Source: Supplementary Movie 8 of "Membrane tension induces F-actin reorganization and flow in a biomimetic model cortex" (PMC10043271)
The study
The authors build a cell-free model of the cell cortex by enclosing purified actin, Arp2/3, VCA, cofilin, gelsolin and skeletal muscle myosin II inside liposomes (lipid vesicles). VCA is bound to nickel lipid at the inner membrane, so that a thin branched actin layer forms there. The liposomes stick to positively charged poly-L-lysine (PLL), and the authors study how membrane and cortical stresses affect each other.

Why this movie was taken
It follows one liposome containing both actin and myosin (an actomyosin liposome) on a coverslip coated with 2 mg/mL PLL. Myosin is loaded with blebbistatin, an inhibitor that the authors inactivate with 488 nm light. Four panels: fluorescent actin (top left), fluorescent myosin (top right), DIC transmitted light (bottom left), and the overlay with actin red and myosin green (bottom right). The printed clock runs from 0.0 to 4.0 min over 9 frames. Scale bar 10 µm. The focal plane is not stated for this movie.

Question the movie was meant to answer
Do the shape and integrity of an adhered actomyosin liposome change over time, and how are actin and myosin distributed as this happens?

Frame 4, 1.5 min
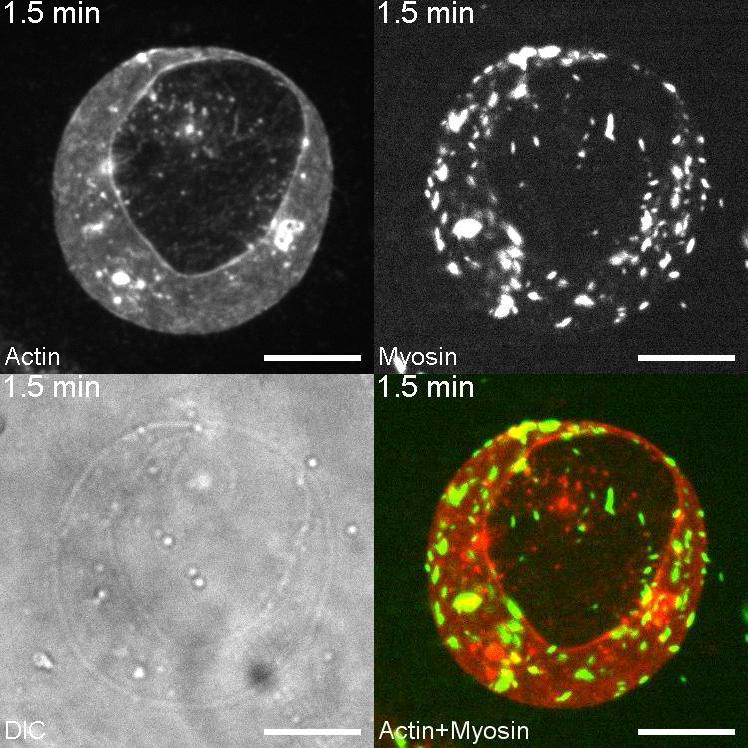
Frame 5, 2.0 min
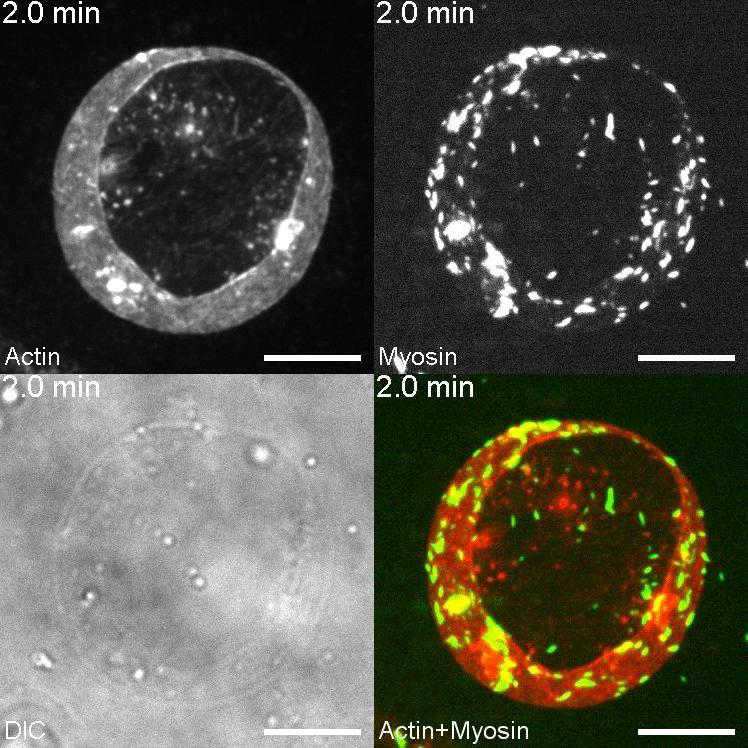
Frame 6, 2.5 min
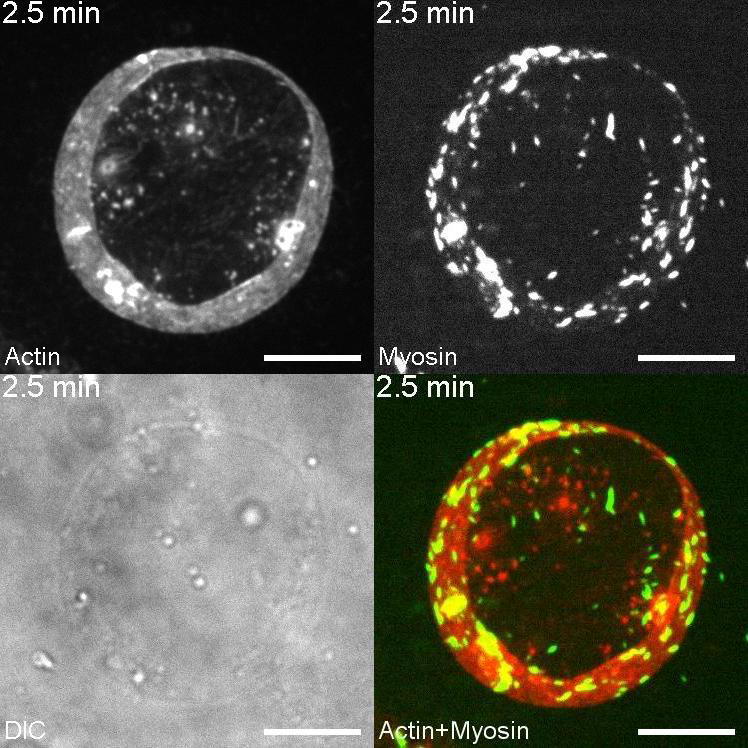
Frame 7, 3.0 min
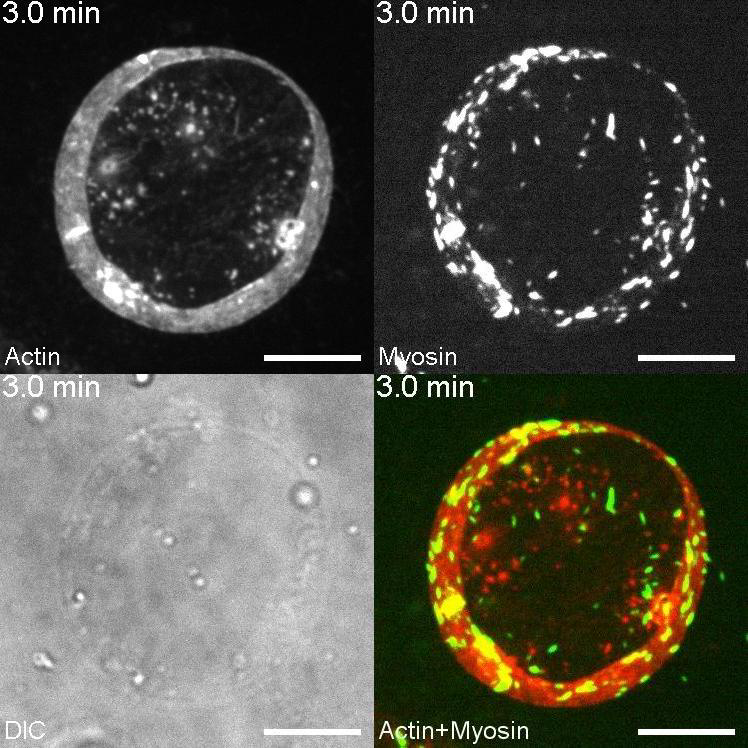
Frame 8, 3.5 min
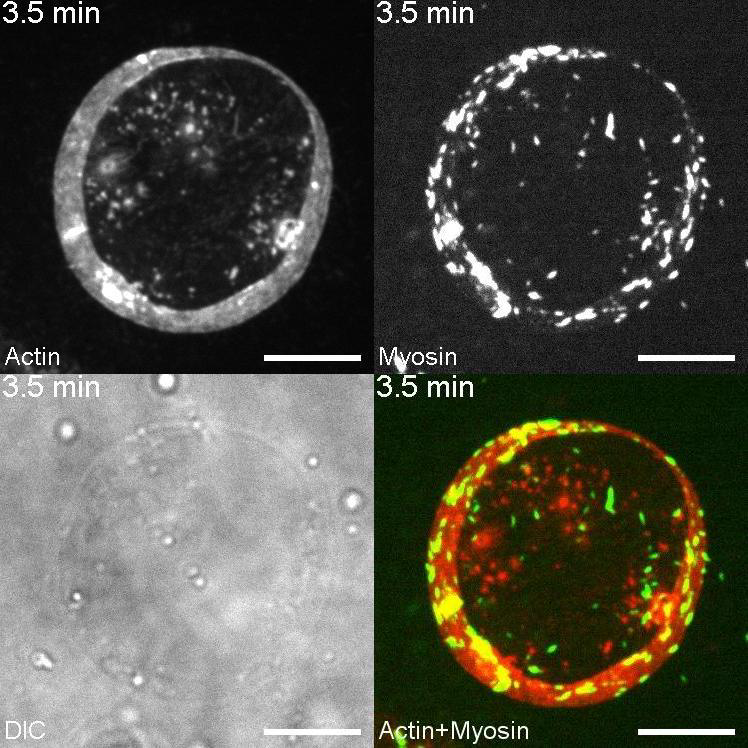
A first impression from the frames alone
Myosin-free actin spots brighten in place on the adhered membrane after the vesicle has opened. The frames show fixed actin spots gaining brightness and new ones appearing from about 2.0 min, while diffuse actin around them dims and myosin rods beside them stay unchanged. A ruptured vesicle should lose its contents to the medium, so free actin should be diluted and cofilin would be expected to favour net loss. Selective local gain is therefore unexpected. Inference: VCA on nickel lipid may be clustering and focusing Arp2/3 nucleation, the diffuse layer may be coalescing into foci, or actin may be released from the torn cortex and captured. Such spots also form before rupture in Supplementary Movie 5, so opening is not strictly required.

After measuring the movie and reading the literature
Actin spots keep forming after the vesicle opens
In one artificial cell-like vesicle that bursts open on glass, 24 of 106 actin spots on its stuck-down lower face appear or brighten strongly, 19 of them clearly after being uncovered, while most neighbouring spots stay constant and the thin actin layer around them fades.

The cause of what follows is untested: no latrunculin, ATP-free buffer, nucleator label or z-stack exists for this liposome, and it is a single vesicle.

The liposome of Movie 8 opens between 0.5 and 1.0 min, and its upper actomyosin cortex slides outward, uncovering the lower adhered face. Of 106 actin spots there, 24 gained strongly in local contrast, one lost as much, and 79 hardly changed. Choosing spots without favouring late frames gave 22 gains and one loss among 141; among spots already visible before rupture only 7 of 138 gained. So this is mainly faint or unseen sites becoming bright. Nineteen of 24 gained clearly after full exposure. Stable spots 1.2 µm away did not change while growers rose, and in-plane myosin stayed level, which excludes focus and display gain. The actin layer between them faded.

Details of the first report change. Twelve onsets lie under or within 0.7 µm of the sliding cortex and are ambiguous; twelve lie 1.5-7.3 µm inside the opening. Growers are not concentrated where the cortex retreated last.

The behaviour is largely expected. The authors describe these spots, their growth with dimming of the layer, and their dependence on Arp2/3 and outer ATP. The outer buffer holds 2 mM ATP, so opening supplies ATP as well as diluting actin. Re-assembly on admitted ATP is my best explanation, at about even odds.

Several results count against it. Fifteen of 24 growers made at least half of their gain in one 30 s step, which fits capture of fragments from the torn cortex as well. Net signal rises within 0.94 µm of growers (12 of 13) but not within 1.25 µm (4 of 9), so gathering of nearby actin is not excluded. Movie 9 became permeable without gaining spots, and Movie 7, lacking Arp2/3, cofilin and gelsolin, showed more spot-like peaks after rupture, though debris is included. Nucleator clustering, the first reader's idea, is compatible but untested.

What differs from the paper is timing and place. In Movies 5 and 6 growth comes mostly before rupture, a median 1.5-1.7 µm from the edge; afterwards 1 of 190 and 13 of 178 unsaturated spots grow. The plotted spots and clusters level off after rupture. Here growth lasts three minutes after opening, a median 5.9 µm from the contact line. The paper shows this liposome only to 2.0 min, for pore and cortex flow.

I judge the observation real and the novelty modest: a late, deeper case of a reported behaviour, in one liposome. Latrunculin or ATP-free buffer at opening, with faster imaging, would separate assembly from capture.

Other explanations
1) Capture or settling of actin fragments from the torn, contracting cortex, about 0.22. For: plentiful supply; 6 of 24 have no visible precursor; 15 of 24 gain at least half in one 30 s step and 6 of 24 at least 70%; Movie 7 shows more peaks after rupture without Arp2/3. Against: 9 of 24 rise over several steps at one place; background outside the vesicle stays 6.8-7.4, although that surface is not the same. 2) Coalescence of the diffuse lower layer into foci, about 0.18. For: the layer fades and could supply enough; summed signal within 1.25 µm is unchanged (4 of 9 positive). Against: within 0.94 µm there is net gain (12 of 13), and the layer near growers fades no more (0.79) than far away (0.61), though spot haze biases this. 3) VCA/nickel-lipid clustering (first reader): could explain fixed sites; untested, compatible with the best explanation. 4) Deposits of the sliding edge, or cortex overlying the spot: may account for some of 12 early onsets; excluded for the 12 starting 1.5-7.3 µm inside the opening. 5) Focus, gain, drift, bleaching: under 0.05 for the spots; stable neighbours do not change. Bleaching or loss of out-of-focus light may contribute to the fading layer.

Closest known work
PMC10043271 (opened, the source) is nearest: same spots, same anticorrelated dimming, Arp2/3 and outer-ATP dependence. Left as new, in 1 liposome: growth after opening, sparse (24 of 106), median 5.9 µm from the contact line, staggered onset. PMC11648614 (opened, passages): full-length His-tagged N-WASP condenses on nickel-lipid supported bilayers and actin polymerises in the condensates; a possible mechanism for fixed sites, but not VCA and no ruptured vesicle. PMC9361016 (abstract only): nephrin clusters raise Arp2/3-dependent assembly on bilayers; needs multivalent partners. PMC11236970, PMC12139798 (abstracts only): liposome cortex and shape changes, no mention of such spots in the abstracts. Five searches found no paper on spot growth after opening; abstracts only, so a weak negative.

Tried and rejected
First run on Movies 5 and 6 used wrong centres; redone. Late-frame spot choice was biased to gainers; repeated with early and mixed choice. Random points gained more than 25 in 27 of 400 and lost in 3: the 27 include points falling near growing spots or near the rim, so this is not a clean null and the stable spots are the better reference. Growers nearer the contact line: no (p = 0.13). Clustered: no (1.88 µm, null 1.42-2.61). Preferential depletion beside growers: not seen, inconclusive. My earlier statement that growers rise smoothly was wrong for 15 of 24. Movie 9 count uses a fixed threshold under global fading, so it is weak; Movie 7 count mixes rings and debris. 8-bit display values, 30 s interval, one plane, no z-stack.

